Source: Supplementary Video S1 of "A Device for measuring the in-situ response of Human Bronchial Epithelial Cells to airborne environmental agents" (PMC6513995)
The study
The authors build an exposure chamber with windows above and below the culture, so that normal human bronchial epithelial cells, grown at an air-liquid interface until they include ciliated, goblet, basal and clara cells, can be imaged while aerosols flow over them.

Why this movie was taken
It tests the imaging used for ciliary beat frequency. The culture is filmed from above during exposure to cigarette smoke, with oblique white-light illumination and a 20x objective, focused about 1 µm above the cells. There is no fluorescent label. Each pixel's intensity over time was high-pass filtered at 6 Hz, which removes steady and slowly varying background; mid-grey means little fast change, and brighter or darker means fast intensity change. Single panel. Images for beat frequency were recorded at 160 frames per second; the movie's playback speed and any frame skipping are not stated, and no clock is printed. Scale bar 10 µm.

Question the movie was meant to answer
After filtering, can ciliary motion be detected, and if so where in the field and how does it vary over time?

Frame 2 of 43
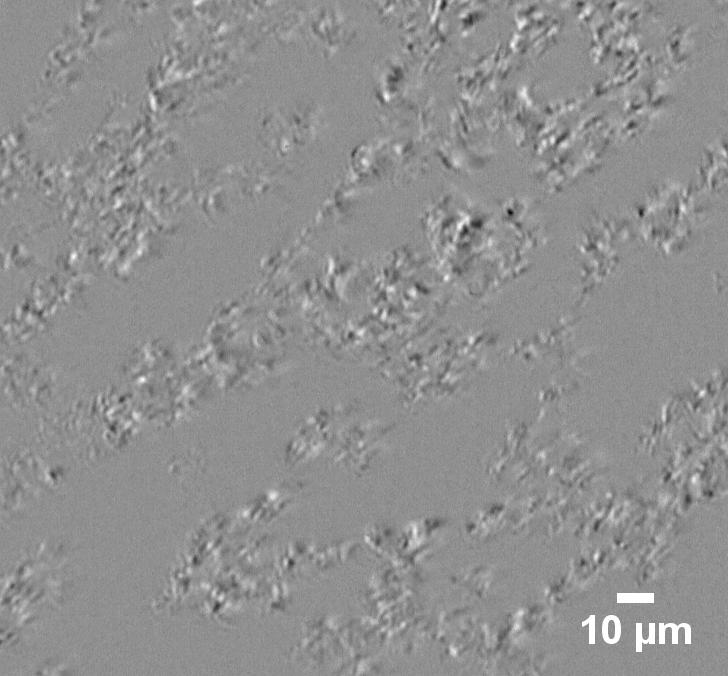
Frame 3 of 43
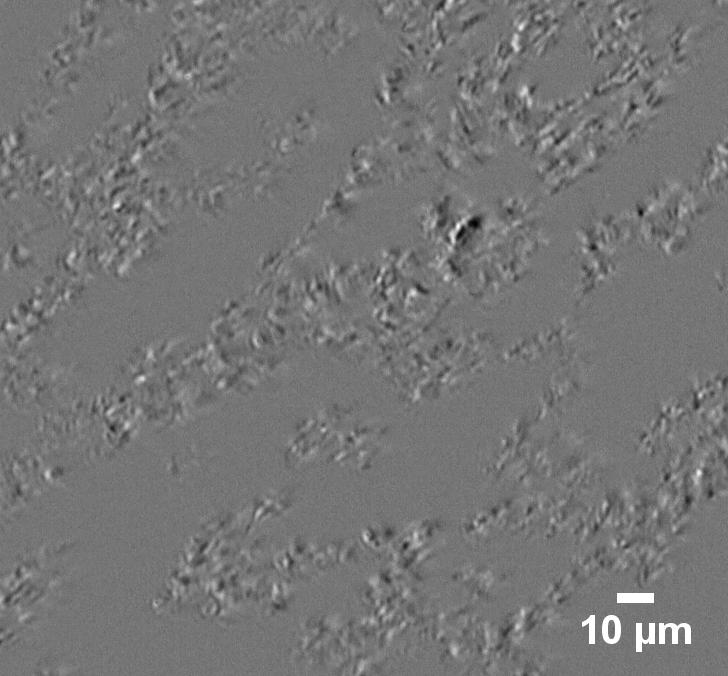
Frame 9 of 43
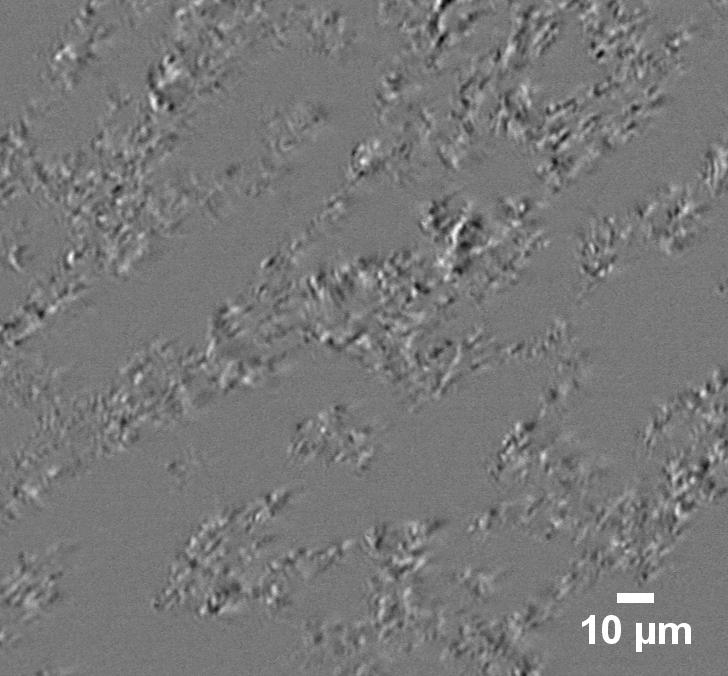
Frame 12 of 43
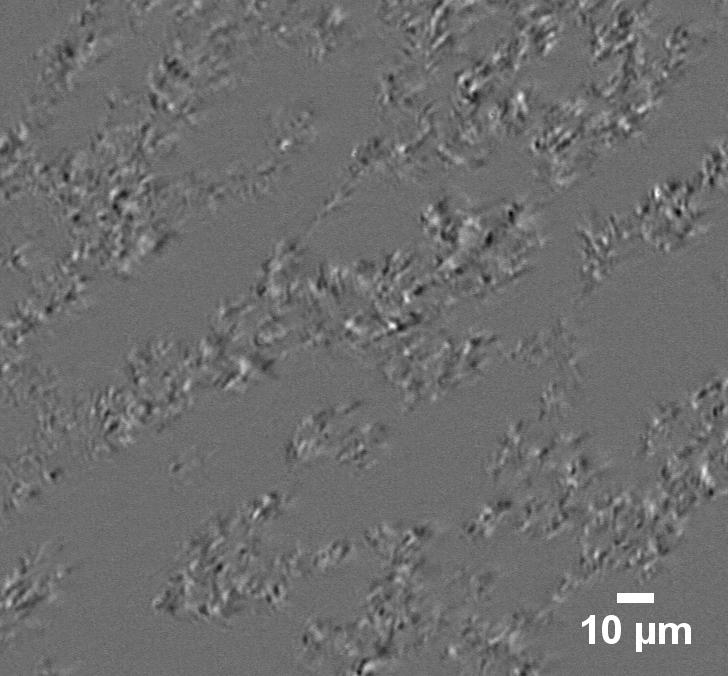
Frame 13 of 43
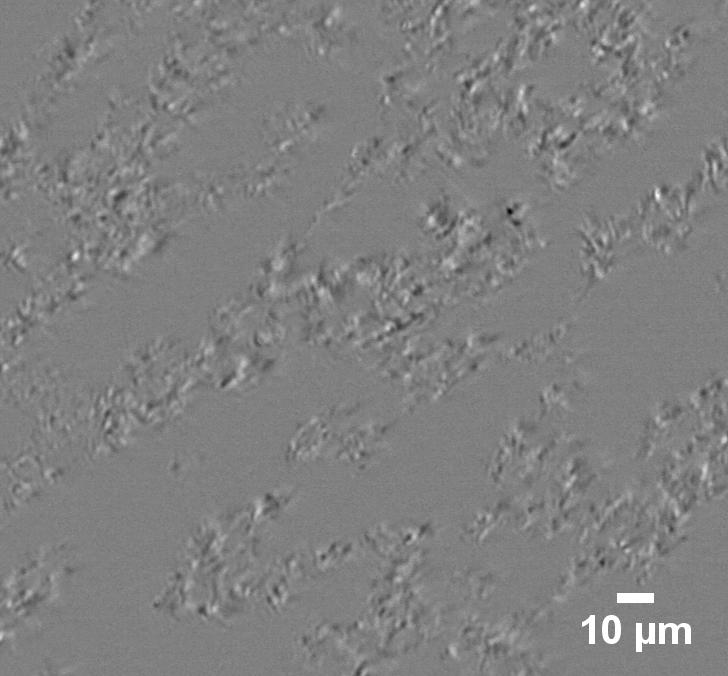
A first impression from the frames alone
Two sites in one continuous patch beat at different rates and slip past each other by about one cycle. Frames: the edge spot darkens near frames 2, 7, 12-13, 22-23, 28, 33 and 43, about every five frames. The other darkens near 4, 10, 16, 22, 28 and 40, about every six. They are out of phase at frame 4, dark together at 22 and 28, and out of phase again at 40-43. Both sites are read from the same exposures, so uneven frame spacing alone cannot create the slip, although aliasing could change the size or sign of the difference. Inference: intrinsic rates differ by roughly a fifth and hydrodynamic coupling over this distance is too weak to lock them. Whether each site is one cell is a guess.

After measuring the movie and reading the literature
Nearby airway cilia patches beat at different rates
In one short film of a cultured human airway surface, two groups of beating cilia about 22 micrometres apart keep different rhythms, one roughly a fifth faster, and such differences are common across that field.

What cannot be tested comes first. There is no raw high-speed recording, membrane label or control beat movie, so cell identity, coupling strength and any smoke effect stay open.

What is seen is one pair of sites in one 43-frame movie. The edge spot darkens about every 5.1 file frames and the dark spot about every 6.0, at nearly the frames the first reader listed. The file's timing is uneven, in bursts of two or three frames, so I rebuilt a relative clock from the similarity of all frame pairs. On it the rates are 1.20 and 1.00 of the field average, a ratio of 1.20 (bootstrap 1.18-1.22), similar in both halves and on 5 of 5 clocks. The pair slips by about 1.36 cycles. None of 500 frame-order shuffles came close.

Three results limit this. A skipped cycle in each long gap would reduce the difference to about 6%, although the paper's broad pooled spectrum favours the larger value. Two sites with equal mean rates and wandering phase slip this far in 9.9% of simulated pairs at mild jitter, though only 1 of 1,500 did so with such clean fits. And about half of the active area does not follow one steady rate.

The pair is ordinary for this field. Segmenting the rate map gives 94 domains, with rates mostly 0.80-1.34 of the mean. Among domain pairs 17-27 µm apart in the same active area, 49 of 110 differ by at least 18%, and 19 of 110 by less than 5%. On the one line measured between the sites, the rate changes abruptly within about 1 µm, some 3-4 µm from the edge spot, so distance is not the obvious reason that they fail to lock. Abrupt borders are not the rule: 10 of 43 abutting pairs differ by 18% or more, 15 of 43 by under 3%, and under the strictest threshold 0 of 4.

The first reader's inference of unequal rates is supported. Intrinsic rates and weak hydrodynamic coupling are untested.

The source paper averages pixels into one frequency. Figs 5 and 7 plot only means, and Fig. 6c shows the spread pooled. Unequal rates between cell-sized tiles in human airway cultures are already published (PMC6467870), as are stable frequency patches in zebrafish (PMC9940908). What is new is only this pair's slip. Verdict: correct observation, known behaviour, low interest.

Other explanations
1. Uneven frame spacing makes the slip. For: spacing is uneven. Against: both sites share every exposure and correcting the clock sharpens the edge tone (R2 0.77 to 0.91) with the ratio unchanged. About 0.02.
2. Aliasing changes the size. For: ratio about 1.06 with one skipped cycle per gap. Against: pooled spectral width. About 0.12 that the size is badly wrong; unequal rates would remain.
3. Same mean rate with wandering phase or irregular strokes. For: 9.9% of simulated pairs slip this much at mild jitter. Against: only 1 of 1,500 does so with fits this clean, and both halves give the same rates. About 0.08; a 7-cycle record cannot exclude it.
4. Moving debris. For: both spots have unusually strong contrast. Against: neighbouring pixels share each spot's rate. About 0.03; a particle carried by cilia would still report the local beat.
5. Smoke-caused desynchronisation: cannot be tested, no control beat movie.

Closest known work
Nearest: PMC6467870 (opened), human airway air-liquid cultures. Cell-sized 9.3 µm tiles have different beat frequencies in one field, mapped in false colour, with a coordination length. Same tissue and same point; it does not, in the passages read, follow slip between two named sites.

PMC9940908 (opened), zebrafish nose and brain: stable frequency patches, a cell's rate matches its patch better than the rest, coherence lost by about 20-30 µm. Same pattern, other species, longer recordings and a cell label.

PMC10394421 (opened), mammalian airway cultures: per-pixel frequency maps. Method precedent.

PMC4113993 (opened), Volvox cell pairs: drift when far apart, slips between, locking when close despite up to 10% mismatch. Mechanistic precedent.

PMC3973360 seen in search only, not opened.

Left as new: only this pair's slip of about 1.36 cycles in this movie.

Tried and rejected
Other starting points for the clock fit gave worse solutions (cost 1.5-16.6 against 1.12). Integer-step clocks with gaps of 3-5 frames, and even 15-18, fit almost equally well, so absolute Hz is not claimed. My earlier white-noise null was too weak, so a phase-wander null was added. My earlier suggestion that domains are generally unlocked from their neighbours is withdrawn: 15 of 43 abutting pairs share a rate within 3%. The 40% figure counted correlated pixels; the domain count, 49 of 110, replaces it, though pairs share domains and are not independent. S2 and S3 cannot show beating.

